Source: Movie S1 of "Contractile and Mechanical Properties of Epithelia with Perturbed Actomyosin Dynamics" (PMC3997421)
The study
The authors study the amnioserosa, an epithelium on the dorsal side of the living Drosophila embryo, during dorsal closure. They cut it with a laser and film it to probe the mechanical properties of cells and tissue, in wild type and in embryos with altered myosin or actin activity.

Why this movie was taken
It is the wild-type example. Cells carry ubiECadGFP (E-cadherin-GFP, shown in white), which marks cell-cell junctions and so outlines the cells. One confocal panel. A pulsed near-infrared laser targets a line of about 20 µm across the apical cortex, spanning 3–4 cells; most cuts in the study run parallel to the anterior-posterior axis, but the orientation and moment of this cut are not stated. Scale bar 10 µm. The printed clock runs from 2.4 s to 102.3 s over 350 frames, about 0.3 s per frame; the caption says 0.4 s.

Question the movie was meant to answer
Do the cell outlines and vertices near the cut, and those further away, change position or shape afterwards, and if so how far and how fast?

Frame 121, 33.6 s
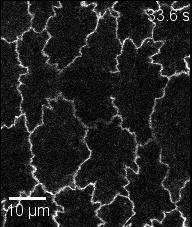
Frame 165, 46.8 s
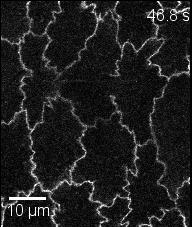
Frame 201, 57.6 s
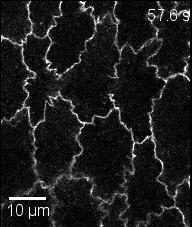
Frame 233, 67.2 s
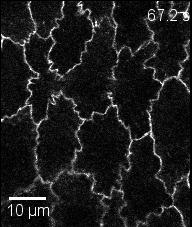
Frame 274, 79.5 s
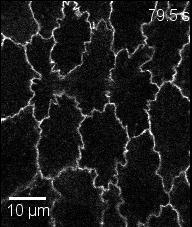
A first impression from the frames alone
The three wounded cells contract very unequally; the left one loses about half its width and takes an hourglass shape. Seen, by rough reading of the contact sheets: at the level of the cut the left cell goes from about 12 µm to 6–7 µm wide, its outer border drawn into an inward point facing the gap. The right cell loses about a quarter of its width and the central cell less. The left cell's lobes above and below the cut also narrow. The notes follow its outer border but not the collapse of the cell. Inference: this cell may have had a different dose of damage, a strong local apical contraction aimed at the wound, or the start of expulsion from the sheet. Its neighbours could also be pushing it.

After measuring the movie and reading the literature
Laser-cut cells shrink strongly, at different times
In one wild-type fly embryo, all three cells crossed by a laser cut lost 31-53% of their visible area within about 100 seconds, the left one early and most and the middle one only after first swelling, but cut cells in other embryos did not all do this and the cause was not imaged.

What is not known comes first: this is one wild-type cut, filmed in one plane, with no myosin, calcium or viability signal. Shrinkage is measured; its motor is inferred.

A laser line severs the two junctions between a left, a central and a right amnioserosa cell. The first reader saw the left cell lose half its width and become an hourglass while the others changed little. Outlining the cells in all 350 frames confirms the collapse of the left cell: its area ends at 0.47 of its start, 0.45-0.50 wherever the line across the gap is placed. Its width at the gap falls by only 34%, little more than the right cell's 31%. The neck lies above the gap, and the inward point is an older kink drawn inward.

The other two cells shrink too, so 3 of 3. The right falls steadily to 0.61. The central swells to 1.27, begins to shrink at about 52 s, then falls as steeply as the left did earlier and is still falling at the end. From their peaks the losses are 55, 45 and 40%. Much of the apparent inequality is timing.

Amnioserosa cells pulse anyway. In an unwounded wild-type movie the deepest drop within 105 s was to 0.59, median about 0.72, in 22 cells. The left and central cells go beyond all 22; the right does not.

Other cuts limit the claim. In the ctMLCK embryo two middle cut cells halve, but a cut end cell expands by 14%. No cut cell shrinks strongly with active Diaphanous or MbsN300 (0 of 6; a check, the latter frame-clipped). Overall 4 of 12 cut cells exceed the controls. Being cut is therefore not enough.

A wound-triggered contraction added to each cell's pulse is the best reading, at 55%; coincident pulses are the main rival. Two supporting signs weakened on checking: cadherin haze near the wound rises before, not during, the central cell's shrinkage, and border shapes suggest pulling above the point but slackening below it. Expulsion is unlikely because the left cell's shrinkage slows. Laser dose and tilt remain open.

The source paper shows this embryo at -1 and 15 s, plots only recoil and sets later times aside as wound healing. Contraction toward wounds is known, for example in Xenopus. What remains new is small: the staggered area curves of three cells in one embryo.

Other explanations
(1) Ordinary pulses in unlucky phase, 25%. For: one control falls 41% in 105 s, uncut neighbours change by 25-33%, the right cell is within range, cut end cell in S3 does not shrink. Against: left (0.45) and central (0.56) exceed 22 of 22 controls, which were given 15 min rather than 105 s to show their worst drop.
(2) Different dose or cut ending inside the left cell, 10% as cause of the inequality. Fig. 2A is this embryo, with the 20 um bar reaching about a quarter into the left cell and a short way into the right (bar as cut position is inferred). Both end cells are partly cut; not separable. Bleaching gave no end points.
(3) Start of expulsion, 3%. Against: shrinkage slows to -0.09/min, 126 um2 remain, junctions persist, no rosette. Film too short to exclude.
(4) Pushed by neighbours, about 4%. Border shape is mixed (straight above the point, ruffled below), so pull versus push is not settled.
(5) Tilt or focus, about 3%. 1-2% change across the refocus; tilt untested.

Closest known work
PMC10918254 (opened, passages; Xenopus): nearest. Wounds trigger a contractile actomyosin array and cortical flow, and nearby junctions are pulled to the wound; differs in animal, in using actin signal, and in not following areas of several cells sharing one cut. PMC3997421 (source, passages): same movie; names wound healing after about 10 s, measures recoil only. PMC4656187 (opened, passages): unwounded amnioserosa area oscillations of 90-360 s. PMC6291457 (opened, passages): junction cuts, recoil and straightness. PMC12402285 (opened, passages): amnioserosa delamination and myosin. PMC9497110, PMC6223217: listed only, reviews of cell wound repair. Searches 24-26, 28-31, 37, 38 listed no open paper measuring area of each cut amnioserosa cell; paywalled work not searched. Left as new: only the per-cell area time courses and their stagger in one embryo.

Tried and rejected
'Half its width' (row-averaged -34%). Haze as a marker of contraction (does not track the central cell). Lengthening radial border as independent proof of pulling. Cell 'T' leaked across the frame and S6 cell 23 was lost; both dropped (the percentile line printed in a check includes the lost cell, median recomputed). S3 'd' left the frame; S4 'f', 'i' unusable. S3 'a' was first overlooked as a cut cell; its right border dims to 0.43 at the cut level, so it is cut and counts against.

